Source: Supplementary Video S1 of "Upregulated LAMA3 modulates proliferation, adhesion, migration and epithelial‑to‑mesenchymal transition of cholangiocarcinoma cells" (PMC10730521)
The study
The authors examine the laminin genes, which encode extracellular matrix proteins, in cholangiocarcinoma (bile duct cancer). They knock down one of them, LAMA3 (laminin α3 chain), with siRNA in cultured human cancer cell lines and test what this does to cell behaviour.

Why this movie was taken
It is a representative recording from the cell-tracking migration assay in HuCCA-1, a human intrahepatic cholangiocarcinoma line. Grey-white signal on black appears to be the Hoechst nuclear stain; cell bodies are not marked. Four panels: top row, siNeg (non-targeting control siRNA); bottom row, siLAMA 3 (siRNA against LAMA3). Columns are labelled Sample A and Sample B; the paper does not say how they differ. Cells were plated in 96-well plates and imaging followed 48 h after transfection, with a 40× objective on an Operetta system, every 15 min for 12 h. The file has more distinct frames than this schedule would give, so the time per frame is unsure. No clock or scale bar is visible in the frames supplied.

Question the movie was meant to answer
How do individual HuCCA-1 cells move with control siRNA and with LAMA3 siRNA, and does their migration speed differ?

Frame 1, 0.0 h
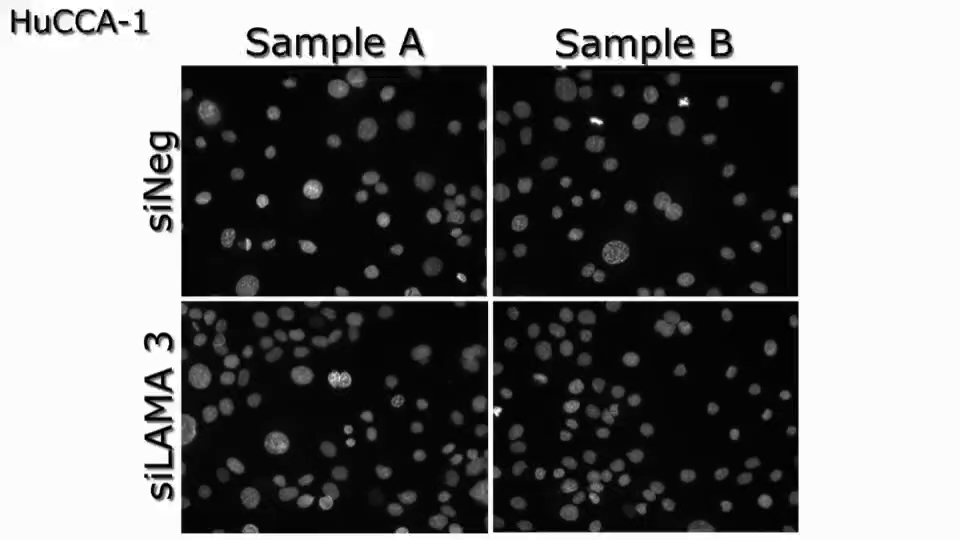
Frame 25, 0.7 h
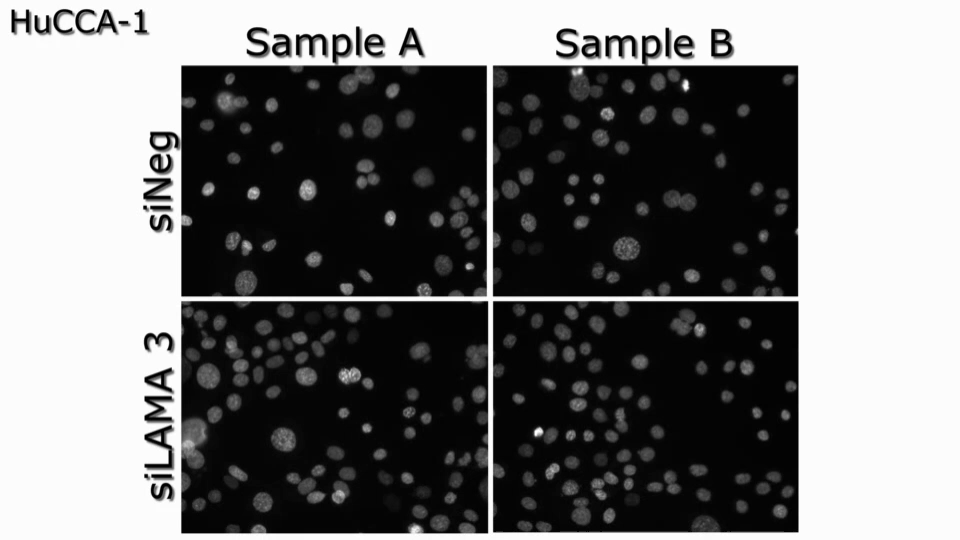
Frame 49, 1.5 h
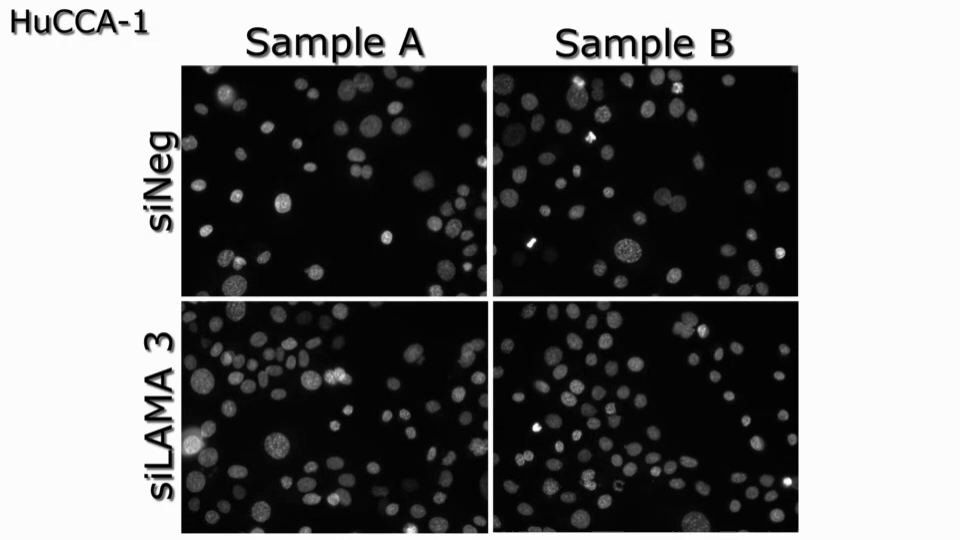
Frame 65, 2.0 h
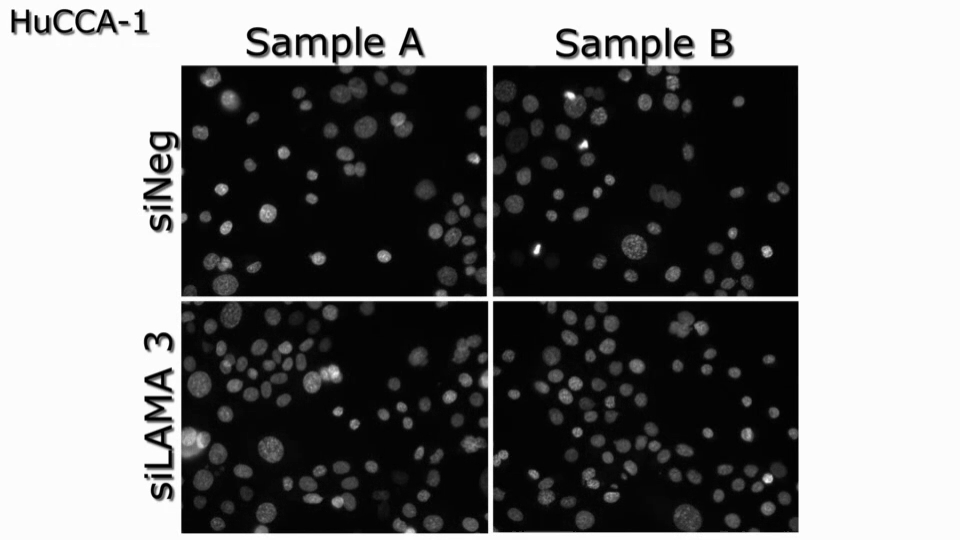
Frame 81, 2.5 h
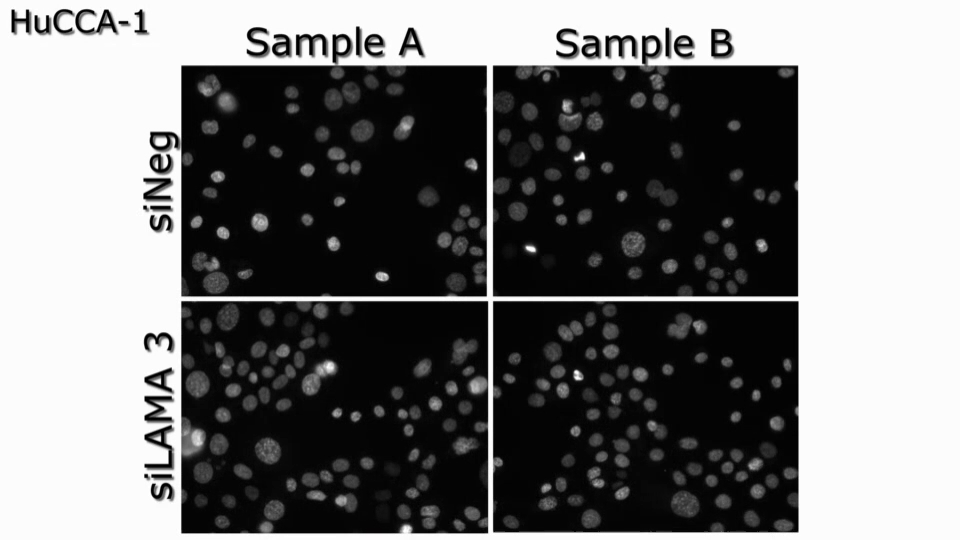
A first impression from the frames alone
Repeated mitotic exit without division: condensed figures each decondense into one nucleus. Seen: several compact or bar-shaped Hoechst figures, one held for about 2 h, loosen into a single textured nucleus with no second chromosome set in any image. Known: mitotic slippage or failed segregation gives tetraploid nuclei, and giant nuclei are present in these fields. Inference: the culture may be making polyploid cells during the recording. The line's own biology, Hoechst with light, or transfection stress could be the cause, and this movie cannot separate them. At 15 min sampling, separation followed by re-fusion could be missed.

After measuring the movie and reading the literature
Cancer cells under imaging fail to divide
In one field of a nuclear-dye movie, four of four measured dividing bile-duct cancer cells condensed their chromosomes and then relaxed into one nucleus that still held the doubled DNA; damage from the dye and the imaging light is the likely but untested cause.

The cause of what follows cannot be tested here: there is no unstained, unilluminated or mock movie.

A cell completing mitosis should turn one condensed chromosome mass into two nuclei with half the DNA each. In siNeg Sample B, four of four figures measured through exit do not. The file is 49 real images, each repeated, at 15 min. A plate present at the start becomes one coarse-textured nucleus within 45 min. Two cells first seen as interphase nuclei condense at 1.0 and 1.5 h, stay condensed about 2 and 1.6 h, then relax into one nucleus; the fourth does so after at least 1.25 h.

The decisive measure is DNA signal. Where seen before condensation it is about twice the field median, and after exit it is again about twice, not one; stable nuclei vary by about 4%. Readings drop to about 1.5 while condensed, when pixels saturate. Permanent loss of a sister set is rejected for these four; brief separation and re-fusion is not.

Across HuCCA-1, six of ten scorable figures relax to one nucleus, four stay compact or round up, and none is seen to make two. The sister-pair detector also found none, but it was never validated on a normal telophase. KKU-213 is mixed: four siNeg figures end as one lobed mass by eye, while others stay condensed or split incompletely.

The first reader's observation holds. The inference that the culture is becoming polyploid is only partly supported: these nuclei hold a G2-like amount, re-replication was not seen, giant nuclei predate the movie, and three of four panels show no rise in high-DNA nuclei; the fourth is unreliable.

The likeliest cause is Hoechst, with or without light. Cells were stained at 1:500 and imaged every 15 min; both siRNA arms and both lines are affected; unimaged HuCCA-1 cells have an ordinary cell-cycle profile. SiR-Hoechst with light tangles chromosomes and blocks segregation. Against a slow light dose, one cell failed after about three recorded exposures. Transfection stress and the line's own biology remain open, as does slippage versus failed anaphase.

The paper uses the movies for speed only. What is new is a case, not a principle: four measured cells in one field showing a known hazard.

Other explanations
1. Transfection stress, alone or combined (about 0.15). Every panel is transfected and no mock movie exists; mock and siNeg fixed-cell profiles are similar, which is only indirect evidence against.
2. The lines' own slippage or polyploidisation (about 0.15). For: giant nuclei from frame 1. Against: failure of 10 of 10 scored figures would not let a culture expand (inference); ordinary flow profile.
3. Brief separation and re-fusion, or cytokinesis failure with a fused nucleus, between 15-min images: not excluded; compatible with the same causes. Permanent loss of one daughter set is rejected for the four (signal would be about 1).
4. Apoptosis instead of mitosis: under 0.05 for the four (plate shapes, full decondensation, recovered area). It may fit the non-relaxing figures, such as the right-edge body and the siNeg A body.
5. Focus, saturation or compression artefact: unlikely; neighbours are unchanged, and clipping only lowers condensed values.

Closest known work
Nearest: PMC10509460 (opened in passages): SiR-DNA gives dose-, time- and light-dependent chromosome bridges that obstruct segregation and cytokinesis in four human lines. Same outcome class. Different: far-red dye, bridges seen in anaphase at fine time steps, other lines. What is left as new: only the case, that is single-nucleus exit with conserved DNA signal in 4 HuCCA-1 cells under ordinary Hoechst time-lapse; cause untested.
PMC5962532 (passages): SiR-Hoechst gives DNA damage and G2 arrest; states Hoechst 33342 damages DNA; about entry, not exit.
PMC10620154 (part): strong blue light prolongs mitosis in RPE1, but cells still segregate; no Hoechst in the part read. A keyword search there for slippage found none.
PMC11468280 (passages): live Hoechst is advised at nanomolar dose; abstract calls the 57 nM effect significant while a results passage calls a slight drop insignificant; no single-nucleus exit in passages read.
PMC6123973 (passages): integrated Hoechst reports DNA content; warns of dye toxicity.
PMC13672370 (passages): slippage makes single deformed tetraploid nuclei; it also says cytokinesis failure gives a few single nuclei, without deformation.
Purschke 2010 on Hoechst 33342 phototoxicity: seen only in reference lists, not read.

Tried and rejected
DNA histograms early versus late gave no support for ongoing polyploidisation: fraction above 1.6x the mode 0.28 to 0.30 (siNeg B), 0.46 to 0.40 (siNeg A), 0.33 to 0.32 (siLAMA3 A), 0.24 to 0.39 (siLAMA3 B). The last rise is not trusted because the mode bin falls from 8250 to 6750 and cells leave the field. Condensed-figure counts by automatic threshold missed most figures, so no rate is claimed. KKU automatic tracks at panel borders are frame-edge artefacts. Sister-pair hits in KKU are mostly crowding, debris or the persistent bars. Figures at edges or leaving the field, such as the siLAMA3 B left-hand one, have no scored fate. Registration shifts follow cell movement and were not used.

